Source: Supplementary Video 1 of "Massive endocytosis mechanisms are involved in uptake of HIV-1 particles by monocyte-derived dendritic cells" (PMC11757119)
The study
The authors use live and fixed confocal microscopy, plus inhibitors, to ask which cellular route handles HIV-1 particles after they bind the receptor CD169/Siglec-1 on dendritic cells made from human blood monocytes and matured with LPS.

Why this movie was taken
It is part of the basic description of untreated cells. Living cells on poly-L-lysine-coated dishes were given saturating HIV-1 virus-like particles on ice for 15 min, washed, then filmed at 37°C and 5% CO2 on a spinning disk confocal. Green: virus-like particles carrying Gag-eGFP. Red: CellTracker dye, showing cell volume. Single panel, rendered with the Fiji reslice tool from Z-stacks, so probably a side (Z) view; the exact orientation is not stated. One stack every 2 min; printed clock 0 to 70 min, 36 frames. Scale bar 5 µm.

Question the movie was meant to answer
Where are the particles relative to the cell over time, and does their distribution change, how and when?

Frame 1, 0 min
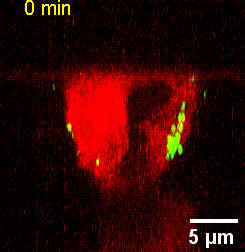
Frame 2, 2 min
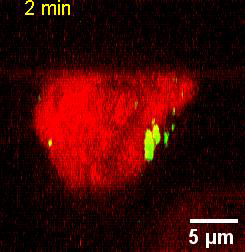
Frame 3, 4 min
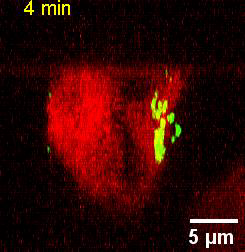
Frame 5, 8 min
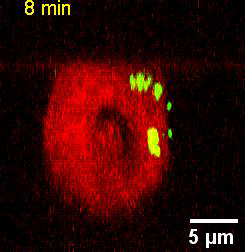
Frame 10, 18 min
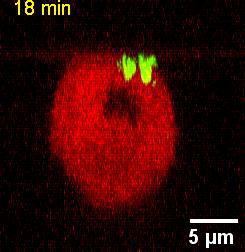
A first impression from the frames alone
The main patch shrinks and gains dye overlap while parked, then departs several minutes after its neighbours. Seen: the patch stays near 8 µm from the dish until 12 min while the upper group from the same flank has already reached the face. During this wait its length falls from over 3 µm (6 min) to about 2 µm (12 min), it lies progressively inside the dye outline, and its signal overlaps CellTracker strongly. It then covers about 4.5 µm in roughly 4 min. Inference: transport may wait for compaction, for enclosure by a fold, or for release of an attachment. One flow starting everywhere at once does not explain it. The notes mention the stagger but do not link shrinkage with departure. One event in one cell cannot show cause.

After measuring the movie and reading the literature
One virus patch reaches the pole later
In one filmed dendritic cell, a large patch of HIV-like particles stayed put for about six minutes while neighbouring particles moved to the dish-side pole, then followed in about four; the 3D view of the same cell does not confirm that it lost area or became buried before leaving, and why it waited is untested.

No cause can be tested here: this is one patch leaving once in one cell, with no raw volume, membrane or actin label. What can be checked is whether the described sequence is there.

Virus-like particles on this cell begin as an elongated field on one flank and end as one cluster at the dish-facing pole. The first reader saw that the largest patch waits while its neighbours travel, and that is true. Its centre stays 7.7-8.0 µm from the dish from 6 to 12 min, then is 5.2 µm away at 14 min and 3.1 µm at 16 min; the upper group is near the pole by 8-10 min. Video 2, a 3D rendering of the same cell, shows the same stagger but is no independent repeat. The only other cell, in Video 3, shows no separable delayed patch, at a time step that could miss one: 0 of 1.

The link between shrinking, burial and departure is not supported. In the section the patch shortens from 3.5 to 2.2 µm at every threshold. Part of this is general, since the other green in that half also loses section area (-23% against -46%). In 3D, measured against the patch's own peak, area is flat from 8 to 12 min and larger at 14 min. Against my reading, 3D length falls by 9-22% at three of five thresholds, so a modest change of shape, shorter and wider, may be real. It reverses when the patch moves.

Red in the patch is flat after 8 min, and puncta outside the cell show similar red excess. A dye rim of about 1 µm is present from 6 min, with slight deepening. Yet in 3D the patch is veiled while parked and the most exposed object as it moves, the reverse of enclosure before transport. Opacity and viewing side make that weak evidence for uncovering.

The cell meanwhile narrows from 22 to 13 µm, with narrowing essentially over by 12 min, just before departure. I infer, at about 55%, that rounding and surface position accompany the stagger and section geometry exaggerates the rest; this does not explain why this patch, and not the upper group, waited.

Gathering with basal retraction and constriction is already known in these cells from fixed samples (PMC10065798), as are stalled and drifting viruses (PMC2777510). The source pictures the two-part arrival in Figure 1E without measuring it and gives polarisation as under 5 min. What is left is small: in one cell, gathering was not one synchronous sweep.

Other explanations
1. Compaction licenses departure (about 12%). For: section length falls at all thresholds; 3D length falls at 3 of 5. Against: 3D area flat, patch widens, and it lengthens again on moving.
2. A fold encloses the patch, then carries it (about 5%). For: about 1 µm dye rim, slight deepening. Against: rim present from 6 min; exposure rises at departure.
3. Release from a cover or local attachment during rounding (about 15%). For: dim beneath or behind dye while parked, bright on moving. Against: may only have passed to the viewer's side; no membrane, actin or adhesion label. This is the third of the first reader's options and remains untested.
4. Fragments left and went ahead (about 8%, can coexist). For: joined to the upper group at 4 min, small puncta above it at 8-14 min, tail at 14 min; section shrinkage exceeds that of the field. Against: 3D object not smaller afterwards; saturation prevents a mass balance.
5. Dish drift as the whole cause: rejected for the stagger; the dish line moves smoothly (75 to 53 px in 18 min), was subtracted, and both renderings agree. The remaining 5% or so is unassigned.

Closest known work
Nearest: PMC10065798 (opened, passages). Activated dendritic cells with VLPs: ring-shaped accumulation 4-6 µm above the base, basal membrane retraction and constriction where VLPs gather, delayed by Rho activation. Same: gathering together with cell-shape change. Different: fixed time points; no timing of one patch against its neighbours. What is left as new: only a live timing of that stagger, in one cell.
PMC2777510 (opened, passages): review; viruses on membranes diffuse, drift or stall. Same: stalled and drifting states. Different: single particles.
PMC2515344 (opened, passages): virus compartment in mature dendritic cells polarises, splits and rejoins within minutes. Different: already formed compartment facing a T cell.
PMC4356592 (opened, passages): surface-accessible invaginations 0.8-1 µm deep, so depth does not show closure.
PMC11925468 (opened, passages): macrophages, VLPs move centripetally over hours in a fixed time course.
Source: PMC11757119.

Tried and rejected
Integrated green as mass: rejected, saturated in Video 1 and opacity-dependent in Video 2. Red overlap as enclosure: rejected, similar red excess on puncta outside the cell. Fixed thresholds alone in Video 2: checked with thresholds relative to the patch's own peak and with the tail removed; this withdrew my earlier reading that there was no 3D shortening at all. Patch boxes in a check at 16 min cut a merged object and are not used for size. Automatic dish line at 14 min (99 px) was wrong, corrected to 56; automatic patch choice in a check took merged objects at 0-4 and 16-22 min. Video 3 angular profile: unstable circle centres, few pixels before 30 min, so descriptive only.

